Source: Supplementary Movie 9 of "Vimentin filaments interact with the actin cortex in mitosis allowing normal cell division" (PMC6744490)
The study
The authors express full-length vimentin, an intermediate filament protein, or versions shortened at the C-terminal tail in cultured human cells, and examine filament organisation and cell division.

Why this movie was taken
It belongs to a series testing tail deletions of different lengths. The cells are SW13 human adrenal carcinoma cells (vimentin-deficient clone SW13/cl.2), transfected with a plasmid for untagged vimentin(1-423) and, as a separate product, a red fluorescent protein, plus GFP-vimentin(1-423). This form lacks residues 424-466 and mimics a reported HIV-protease cleavage product. Single panel: live time-lapse overlay of transmitted light (DIC, grey) and GFP-vimentin(1-423) (green); the red protein is not shown. There is no DNA or membrane marker. The printed clock (h:min:s) runs from 00:00:00 to 12:17:33 over 52 frames, roughly 14.5 min apart. No scale bar is visible in the supplied frames.

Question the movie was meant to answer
How do cells expressing vimentin(1-423) behave during mitosis, and where is the vimentin signal over time?

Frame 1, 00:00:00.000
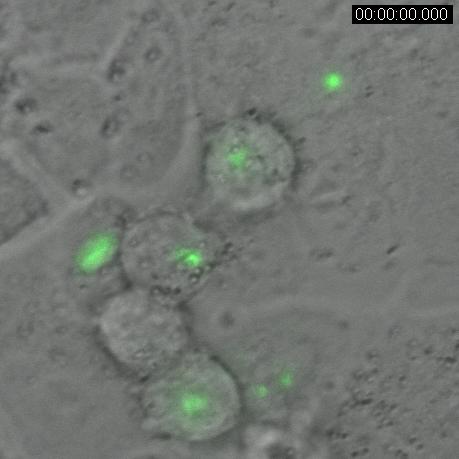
These are SW13/cl.2 adrenal carcinoma cells, which lack their own vimentin, so any network must be built from the introduced vimentin(1-423), both untagged and GFP-tagged. Vimentin normally assembles through its head and rod domains into filaments spreading from around the nucleus. The C-terminal tail helps govern their spacing and contacts with other structures, including actin. As a cell enters mitosis it rounds up, its actin cortex stiffens, and its interphase filament network must be reorganised so that the spindle and cleavage furrow can work. The experiment asks whether vimentin lacking residues 424-466 can make that rearrangement, and whether cells carrying it divide.

At the start, the truncated protein is gathered into compact accumulations rather than an extended network. Three rounded cells hold irregular, mostly interior clumps, with no clear enrichment at the periphery. A flatter neighbour contains a dense oval body, possibly beside or over its nucleus, and spread cells carry only small foci. A fourth rounded cell has little detectable GFP and may be untransfected.

The rounded cells could be mitotic, but without a DNA marker and with no chromosome plate or furrow evident, poor attachment or stress is equally possible. Later division or respreading would help distinguish these.

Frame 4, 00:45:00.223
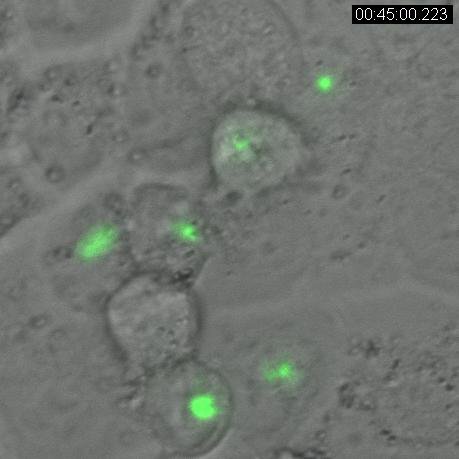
The truncated vimentin is being gathered into fewer, denser bodies rather than built into a network. In the lowest rounded cell, a diffuse clump with surrounding haze becomes one bright, compact mass within 30 minutes while the haze fades. The signal in the mass more than doubles while the cell's total GFP rises by only about half, so small assemblies are probably coalescing out of the cytoplasmic pool, perhaps carried inward by dynein along microtubules; new synthesis or a change in focus could supply the rest. The two foci in the spread cell beside it draw together into one irregular cluster. Coalescence is not the whole story there, because the total signal around them roughly doubles in 45 minutes, so fresh vimentin is probably being added as well.

The labelled cell next to the oval body loses its rounded relief, suggesting that it is respreading, and its clump stays intact. The upper labelled cell and the GFP-poor cell remain rounded. No furrow or pair of daughters appears, so mitosis is still unproven, and the respreading argues for weak or changing adhesion in at least that cell.

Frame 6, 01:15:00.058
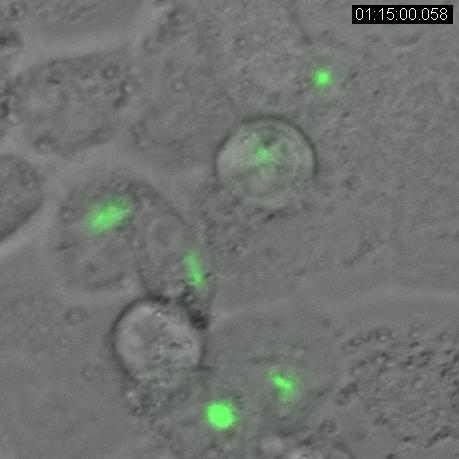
The upper labelled cell tightens into a smooth sphere by 01:00 and stays round, as expected when a cell loses adhesions and its actin cortex contracts. This fits mitotic entry better than its earlier lopsided shape did, but there is still no visible plate or furrow. Its truncated vimentin remains an interior cluster with haze around it, clearly off-centre but not at the cortex.

Elsewhere, rounding proves reversible. The lowest labelled cell loses its raised rim and appears to flatten without dividing, its dense vimentin mass intact. An unlabelled cell above rounds sharply at 01:00 and has lost that shape by 01:15, so rounding alone is a poor sign of mitosis here; it may also have shifted out of view.

The respreading cell draws its clump into a rod along its own long axis as it stretches, and the cluster in the lower spread cell narrows to a short bar. The accumulations are therefore deformable, probably reshaped by cytoskeletal pulling or bundling, though rotation could contribute. No extended network forms.

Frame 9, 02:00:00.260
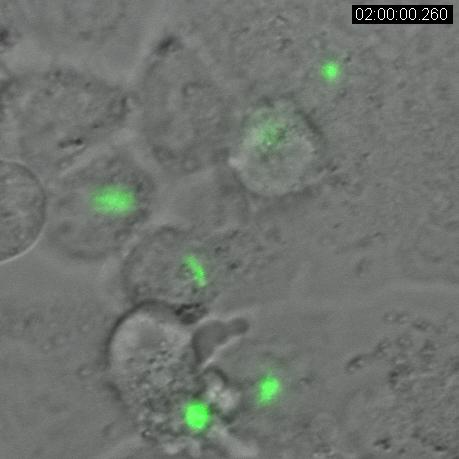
The lowest labelled cell begins to bleb. It lies flat and quiet until 01:45, but by 02:00 smooth blebs surround its bright vimentin mass, and an organelle-free lobe juts out between it and the GFP-poor cell, so that lobe could belong to either. Blebs like these usually form where pressurised cytoplasm pushes membrane off a weakened cortex. The dense mass shifts toward the GFP-poor cell in the same step, intact, probably because its own cell is pulling in.

The upper labelled cell keeps its rounded form without dividing. It stays taut through 01:30, its outline roughens by 01:45, and it is slightly lopsided with a small bleb at 02:00. So modest a change could occur in a cell held in mitosis or in a loosely attached one. Its truncated vimentin loosens into a dim, granular patch, displaced to one side but still off the cortex. The GFP-poor cell elongates and broadens without a furrow.

The lower spread cell packs its bar into a compact body that keeps brightening. The middle cell broadens sideways while its rod keeps its steep orientation, which weakens my suggestion that stretching along the cell axis shaped it.

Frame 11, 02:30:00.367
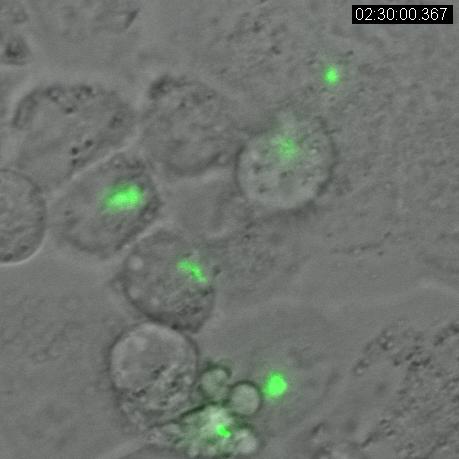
The lowest labelled cell is probably dying. It contracts into a dense, irregular body while blebs swell into smooth spheres, as when actomyosin squeezes cytoplasm through a weakened cortex. Its vimentin mass is still bright at 02:15. By 02:30 only a small irregular remnant persists within diffuse GFP that also faintly tints the blebs. That tint suggests soluble protein is entering them and confirms that they belong to this cell. In other cells, apoptotic caspases cleave vimentin and dismantle its filaments, which would fit. Mitotic phosphorylation could also release subunits, but no furrow is visible, and a focus shift may exaggerate the loss.

The smooth lobe is gone by 02:15, and the GFP-poor cell re-rounds without dividing. The upper labelled cell blebs briefly, then regains a smooth, round outline, its vimentin still in a faint interior patch. The middle cell compacts while its rod tilts but stays intact, so rotation or intracellular movement now explains its orientation better than stretching.

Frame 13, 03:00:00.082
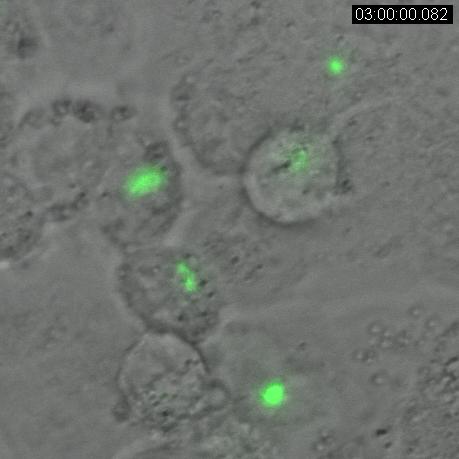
The lowest labelled cell loses its contracted form, and its vimentin remnant disappears as a bright focus. By 02:45 its small blebs have given way to broad, smooth, faintly GFP-tinted lobes reaching the neighbour's compact body; by 03:00 these fade to a dim halo, leaving low, granular material with weak GFP. Blebs that balloon and then collapse fit membrane failure in a dying cell, with soluble vimentin leaking out. Flattening after a blebbing phase would also dim the signal, so death is likely but not proven. The compact body persists, rounding up.

The upper labelled cell stays spherical, shedding or retracting a small marginal bleb, while its vimentin becomes a looser, granular patch. A short dark bar appears beside the patch at 03:00. It could be a chromosome plate seen edge-on, but organelles could look similar, and no furrow is visible.

The middle cell's rod swings steeper again and thickens without breaking up, supporting rotation of a cohesive aggregate. The GFP-poor cell remains rounded and undivided.

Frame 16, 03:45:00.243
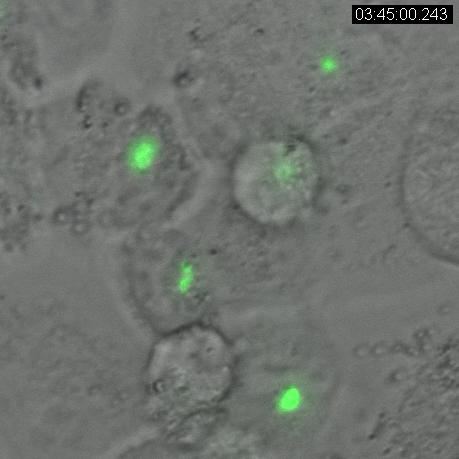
The truncated vimentin now behaves as cohesive inclusions that the cytoplasm turns as units. The middle cell's rod swings through vertical and tilts the other way while the cell flattens; it looks two-lobed at 03:30 but is continuous again by 03:45. The oval body steepens and becomes more compact, turning in the opposite sense, so movement of the whole field cannot explain both. Microtubule motors, actin flow or nuclear rotation could supply the force.

The upper labelled cell still does not divide and stays rounded. It looks slightly angular at 03:30, with its faint vimentin fanned out, then is about 6% narrower by 03:45 as the signal returns to a hazy interior patch. So small a change fits fluctuating cortical tension better than reattachment and renewed rounding. The dark bar does not persist as a plate, weakening my chromosome suggestion.

The GFP-poor cell rounds more smoothly, then shifts toward the compact body's cell with rough blebs at its base and no furrow. Rounding instability therefore extends to a cell with little detectable GFP-vimentin, and cannot simply be attributed to the visible inclusions.

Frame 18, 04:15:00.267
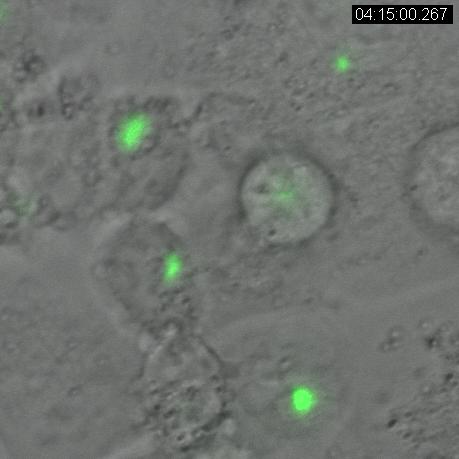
The upper labelled cell stays rounded without dividing, now for more than four hours. At 04:00 it carries a granular bulge on one side; by 04:15 that has been absorbed into a smooth sphere of almost unchanged diameter, probably by cortical contraction. Its truncated vimentin moves from an off-centre position to near the cell centre and loosens into a faint patch with vague rays. A centrosome or spindle could organise such a pattern, but so could loose aggregate among organelles. Full-length vimentin in these cells instead moves to the periphery in mitosis and interacts with the actin cortex (PMC9235546). A cell carrying the same truncation in a companion recording rounds and divides within about an hour, so if this cell is mitotic it is arrested; poor adhesion remains possible.

The GFP-poor cell loses its taut rim and becomes elongated and granular, apparently relaxing or spreading undivided. An unlabelled cell at the field edge rounds into a taut sphere at 04:00, then slips partly out of view with a softer rim.

The inclusions stay cohesive: the middle rod shortens by about 15% and thickens, and the lower one rounds up, probably by packing, though end-on rotation could shorten the rod. The oval body tilts and partly swings back, suggesting rocking rather than steady turning.

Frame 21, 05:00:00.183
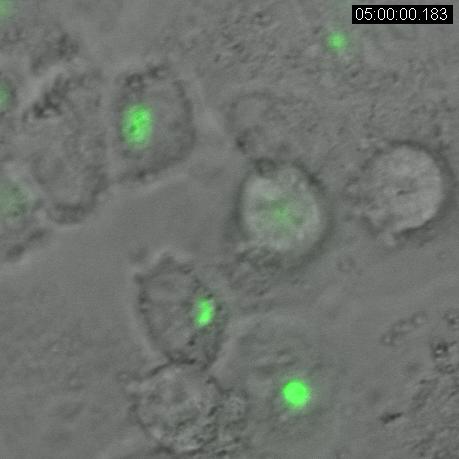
The spread cells are pulling in and parting while their truncated vimentin travels with them as inclusions. The cells holding the oval body and the middle rod develop sharper, darker borders, and a smooth gap opens between them, probably through edge retraction and migration. The middle cell carries its rod toward the GFP-poor cell. The rod keeps its shortened length as it tilts and becomes lobed, so its packing is not reversed here. The oval body broadens and becomes granular, suggesting a looser clump, although focus could contribute.

The upper labelled cell stays rounded, with only a faint, hazy central patch of vimentin. By 05:00 it gains a rough, granular skirt at its base, perhaps blebs or partial reattachment.

The unlabelled cell at the field edge may have divided. After about 45 minutes of rounding it is a taut sphere at 04:45; at 05:00 a sphere more than a tenth narrower lies further into the field, blebbing along one flank. One daughter with its sister beyond the edge would look like this, since blebbing at the outer poles often accompanies late division, but no furrow is seen and a cell shrinking as it shifts would look similar. The GFP-poor cell re-rounds and becomes lumpy without a furrow.

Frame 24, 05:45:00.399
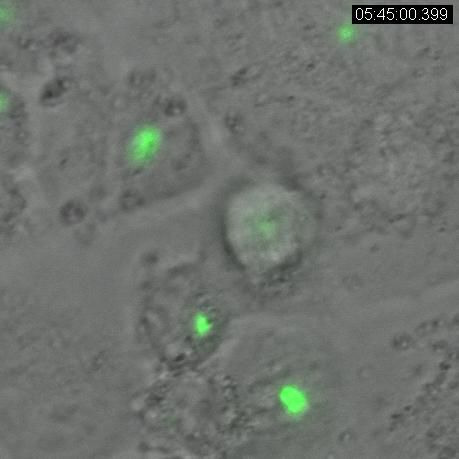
The unlabelled cell at the field edge spreads quickly, probably because it has left mitosis. It goes from a blebbing sphere to an angular, lower shape by 05:15, and is flat and granular by 05:30. About an hour of rounding followed by respreading within 30 minutes matches the division of a cell in a companion recording. No sister is in view, however, so exit without cytokinesis or a simple cycle of detachment and readhesion cannot be excluded. The GFP-poor cell also loses its raised rim by 05:30, without a furrow.

The upper labelled cell alone stays round, with small blebs at 05:15 and a granular foot at its base by 05:45, probably a residual attachment. Its truncated vimentin remains a hazy central patch with vague rays, still off the cortex.

Spread cells soften their dark borders as they flatten again. The inclusions persist: the lower sphere becomes a tilted, angular oblong, so its packing was not final. The oval body looks smoother again, which weakens my suggestion that it was loosening.

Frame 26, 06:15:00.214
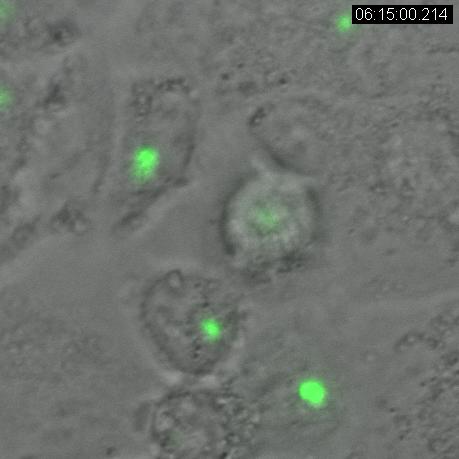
The cell around the middle inclusion is now contracting. Its outline is uneven and granular at 06:00, and by 06:15 it is a compact oval with a continuous border and a clear gap from its granular neighbour. That fits stronger cortical tension and edge retraction. Early mitotic rounding is possible, but dark granules beside the inclusion look more like organelles than a chromosome plate. Its vimentin stays one small, off-centre body, neither dispersing nor reaching the cortex.

The upper labelled cell becomes a smooth sphere at 06:00, then its lower margin turns granular again while a short, pale connection appears to link it to an adjoining spread cell whose edge has sharpened. It probably remains partly anchored as cortical tension rises and falls. Its vimentin is still a hazy central patch, and it shows no furrow.

The cell with the oval body also narrows, drawing out a pointed edge, while that body shortens and turns granular. The lower oblong rounds up once more, so these shape changes are reversible and give no sign of network assembly.

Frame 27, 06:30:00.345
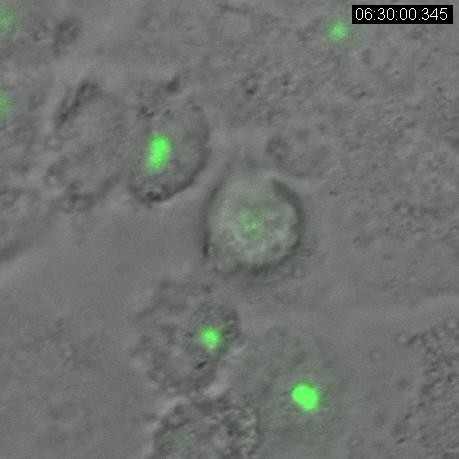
Contraction is passing from one cell to another rather than leading to division. The middle cell gives up its compact oval within 15 minutes: its continuous border breaks into a granular, uneven outline, leaving a darker lobe around its inclusion. That quick reversal weakens my suggestion of early mitotic rounding and fits cortical relaxation, with patchy spreading or ruffling. Its inclusion barely changes.

The cell holding the oval body now contracts instead, pulling in its pointed edge and gaining a smooth, convex lower border. The body lengthens into a short rod with a cleaner outline, probably by tilting or compression, with focus contributing.

The upper labelled cell shifts toward that cell and away from its spread neighbour. The pale connection is no longer distinct and the granular foot shrinks, so it has probably released part of its anchorage. Its truncated vimentin moves with it as a central haze with a slightly brighter core, off the cortex, and still no furrow forms.

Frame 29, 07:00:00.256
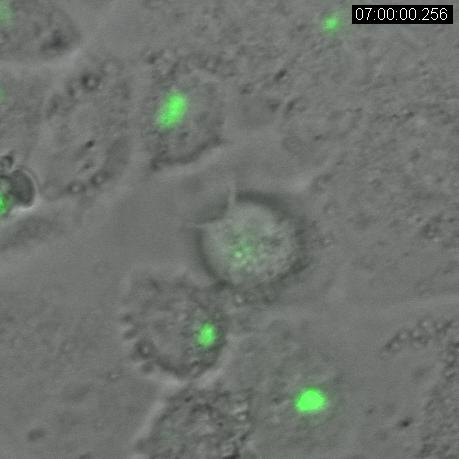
The upper labelled cell is still tethered while its cortex contracts. It is a nearly smooth sphere at 06:45 with small projections, but by 07:00 it has pulled away from the oval-body cell, reversing its earlier drift. Two thin, straight processes remain on that side, with a flattened margin between them. They are probably retraction fibres, actin-rich tethers left at old adhesions; these accompany mitotic rounding but also simple detachment. Its truncated vimentin breaks into small puncta within the central haze, still off the cortex, and no plate or furrow appears.

The oval-body cell relaxes as it moves away, and its rod tilts and widens without dispersing. The middle cell tightens again at 06:45, then becomes lumpy with small blebs, its inclusion intact near one margin. The GFP-poor cell sharpens and loosens over the same interval.

At the field edge, a GFP-bright cell with a dark, smooth bleb appears only at 07:00, so it may be contracting, dying or moving into view.

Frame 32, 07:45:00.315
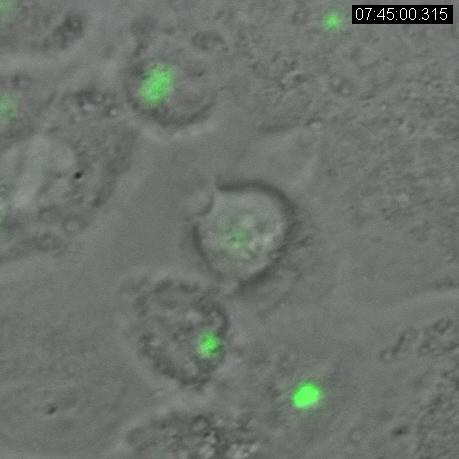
A cell at the field edge is probably dying, repeating the sequence of the lowest labelled cell. Its dark, smooth bleb is still present at 07:15. By 07:30 pale, rounded lobes with a faint GFP tint bulge from the same place, and by 07:45 they are larger and dimmer, with the bright vimentin focus largely gone from view. This fits a weakened membrane or cortex admitting soluble protein into the swellings, although the focus could have left the field.

The upper labelled cell stays held at two points while the rest of its cortex rounds up. The margin between them is concave at 07:15, nearly straight at 07:30 and notched again at 07:45 with a small, smooth lobe inside, probably a bleb. Persistent anchors under fluctuating tension explain this better than a furrow, since the opposite side does not ingress. Its vimentin puncta blur into a hazy streak, then a central cluster, never reaching the cortex.

The other inclusions persist as their cells shift; the oval body broadens and turns granular.

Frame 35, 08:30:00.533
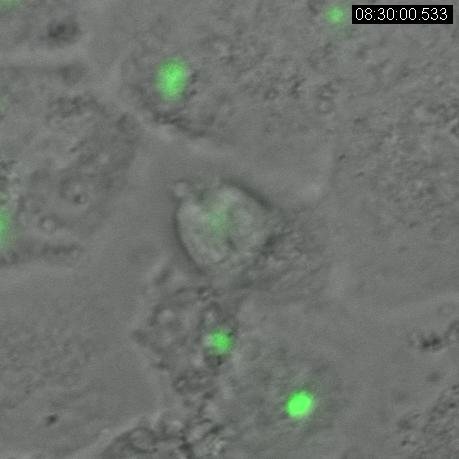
The upper labelled cell loosens slightly on one side without dividing or spreading. Its cortex stays nearly spherical through 08:15, with small blebs replacing the notch beside its anchors. By 08:30 the side facing a granular, flattened margin has lost its taut rim, leaving the cell angular but no wider, as expected if contractility drops locally. No opposing furrow or daughter pair forms. Its truncated vimentin loosens from a central punctate haze into a dim patch nearer the blebbing side, still with no cortical enrichment.

The middle and oval-body cells relax too: the middle cell's compact outline spreads into an uneven, lobed shape, and the other flattens along an oblique edge. Their inclusions stay intact, so spreading does not unpack them into a network.

At the field edge, the pale lobes vanish by 08:15, leaving granular material beside a flat cell, as a collapsed dead cell would. A smooth GFP halo brightens at the margin next to it by 08:30. It is broader than the irregular focus that was lost, so it is probably another cell's inclusion coming into view, and death of the blebbing cell remains likely.

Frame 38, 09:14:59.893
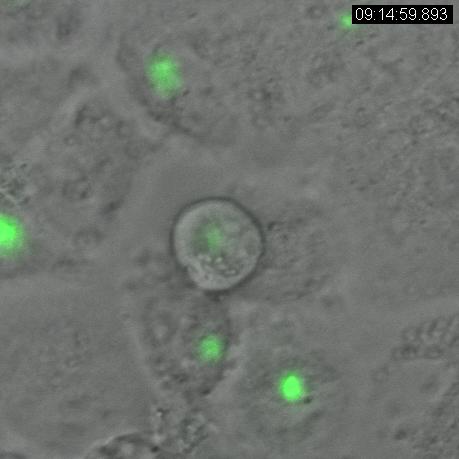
The upper labelled cell tightens again within 15 minutes of its brief angular phase, still without division. By 08:45 it has a compact, round outline, with thin, straight processes beside it that are probably retraction fibres. It is slightly elongated at 09:00 and a smooth, taut sphere at 09:15. A shallow notch on one side is not matched opposite, so a bleb or cortical fold is likelier than a furrow, though a one-sided early furrow cannot be excluded. Small granules or vesicles gather near the notch while the truncated vimentin stays a hazy central patch off the cortex. A spindle can exclude organelles in this way, but so can a displaced nucleus or the aggregate itself. The cell has now stayed rounded for more than nine hours, its diameter varying by only about 7% either side of the mean. That fits prolonged mitotic arrest better than a cell that keeps detaching and respreading, although no chromosomes are visible to prove it.

The middle cell meanwhile spreads into a smoother, tapered shape. Its inclusion stays a single body, and the lower one becomes rounder and steeper again, so neither cell builds a network from its aggregate.

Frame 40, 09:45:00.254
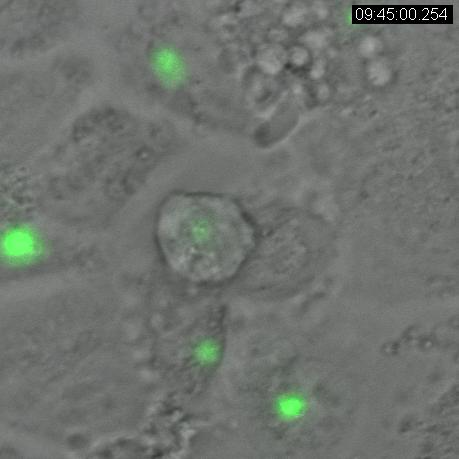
An unlabelled cell beside the oval-body cell erupts into blebs within 15 minutes. Its area is flat and granular at 09:30. By 09:45 it is a cluster of smooth spheres around dark, condensed-looking material, with an organelle-free lobe at one margin. Such abrupt, cell-wide blebbing fits apoptotic contraction, with actomyosin driving cytoplasm through a weakened cortex. A dying cell drifting in from above would look similar, and it is too early to exclude recovery. No GFP tints the blebs, so visible vimentin inclusions are not needed for this response.

The upper labelled cell loses its notch by 09:30 while still round, which argues against an early furrow. By 09:45 it is angular and flat-sided, probably because cortical tension falls unevenly while anchors hold. Its truncated vimentin shrinks to a small central focus in faint haze, still off the cortex and with no division.

The other inclusions persist; the lower one turns from upright to broad, again as a cohesive body.

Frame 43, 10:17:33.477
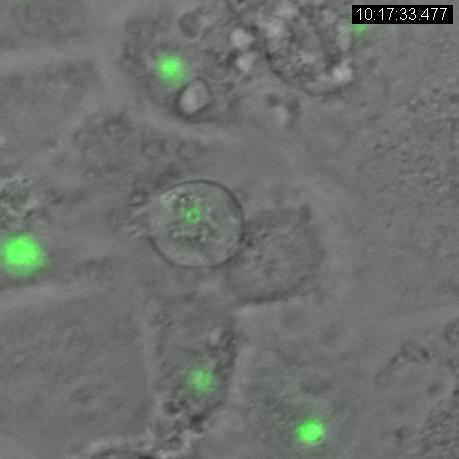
The upper labelled cell's cortex keeps adjusting while the cell stays rounded. Its flat-sided outline becomes more nearly circular within about 2.5 minutes of clock time (by 09:47), is slightly oval again at 10:02, and is a smooth, rounded cell at 10:17. Changes this small and quick fit fluctuating myosin tension in a cortex that remains contracted, not a cell-cycle transition. Small processes and vesicle-like blebs on one side at 10:17 are probably residual anchors. Granules gather around its truncated vimentin, which moves off-centre and resolves from a hazy patch into a tiny ring with scattered puncta. The ring could surround a vesicle or the centrosome, though part of the sharpening may be a focus change. No plate, furrow or cortical vimentin appears.

The blebbing unlabelled cell loses most of its spheres and its organelle-free lobe by 10:02, leaving a compact, granular body with a rounded border by 10:17. Bleb retraction with recovery and late apoptotic shrinkage both fit, so death remains unproven.

The flat neighbour gains a firmer convex edge, while the middle and lower inclusions move away from the sphere intact, probably carried by their cells.

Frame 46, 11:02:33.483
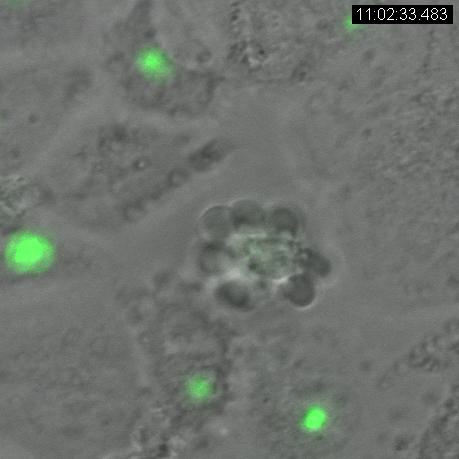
The upper labelled cell abruptly enters violent blebbing instead of dividing, after more than ten hours of rounding. It stays round through 10:47, pulled into points at its remaining anchors. By 11:02 its former place is empty, and a ring of smooth, dark blebs surrounds a shrunken granular core where its flat neighbour lay. The core is the labelled cell, because it carries essentially all of that cell's earlier GFP and the neighbour had none. Lost anchorage probably let it recoil onto the neighbour, which may lie underneath, while actomyosin pressure tore membrane from its cortex.

The truncated vimentin goes from a tiny ring to haze and a ragged focus, then becomes diffuse within the core; the blebs show no clear tint. Apoptosis after prolonged mitotic arrest, a form of mitotic catastrophe, is the likeliest reading, though no DNA marker shows the chromosomes. Caspase cleavage of vimentin is a guess.

The oval-body cell briefly contracts at 10:32, with pale blebs beside its inclusion, and is flat again by 10:47. The earlier unlabelled blebber dwindles to a low granular patch, leaving its fate unresolved. The lower inclusions persist as their cells round slightly and relax.

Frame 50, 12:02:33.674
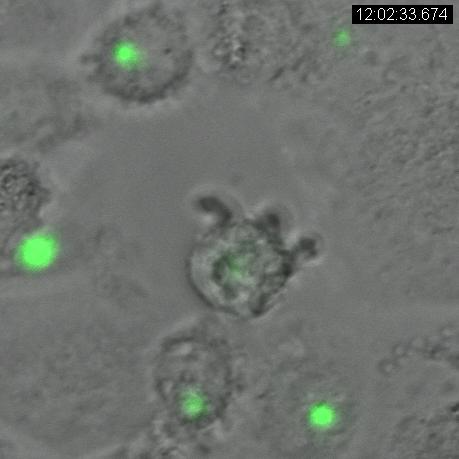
The blebbing cell is folding most of its swollen membrane back into one rounded body. Its ring of smooth spheres thins out by 11:32, and by 12:02 it has a continuous rim on one side and dark, stalked projections on the other. Cortical actin probably regrew under the blebs and pulled them in. The stalks could be residual blebs of a recovering cell or late apoptotic protrusions, so death is less certain than I suggested. Its truncated vimentin draws from a diffuse tint toward a faint central patch among dark granules, which weakens my guess of caspase-driven disassembly, although focus may contribute.

A flat unlabelled neighbour lets go abruptly: it contracts to a granular oval between 11:17 and 11:32, then retreats to the field edge with a transient bleb, leaving bare substrate. Probably its adhesions failed under actomyosin tension.

Two labelled cells also contract, one sharpening, relaxing and sharpening again, with inclusions intact. No furrow forms, so contraction still does not lead to division.

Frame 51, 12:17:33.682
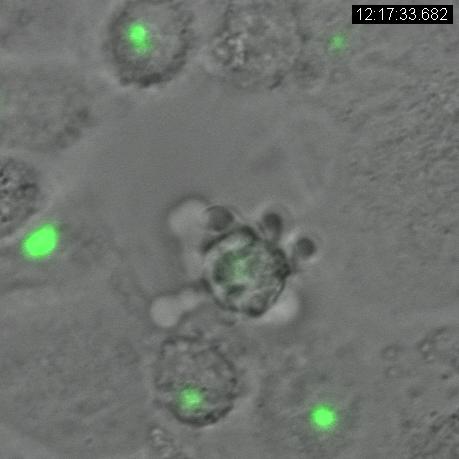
The blebbing cell is now more likely dying than recovering, which reverses my reading of 12:02. Its body tightens into a smaller sphere with a dark, continuous rim, and its stalks round up into dark blebs. Within the same 15 minutes, pale, organelle-free lobes balloon from several sides. Such watery swellings resemble those of the lowest labelled cell and fit membrane failure with water entry, as in late apoptosis, although blebs lying out of focus could also look pale. Its truncated vimentin stays a faint interior patch and does not tint the lobes, unlike in the lowest cell, so gross leakage of GFP is not evident.

The labelled cell below rounds more completely with its inclusion intact. Other inclusions change shape, one becoming two-lobed and the large sphere oblong, without dispersing.

Over 12 hours, vimentin(1-423) stays in interior aggregates, with no network or cortical enrichment, and no labelled cell divides. The blebbing cell had stayed rounded for almost 11 hours, whereas a cell with the same construct in a companion recording divides within about an hour of rounding. Its fate is therefore best read as mitotic catastrophe, arrest in mitosis followed by death, although without a DNA marker the movie alone cannot prove that the cell was in mitosis.

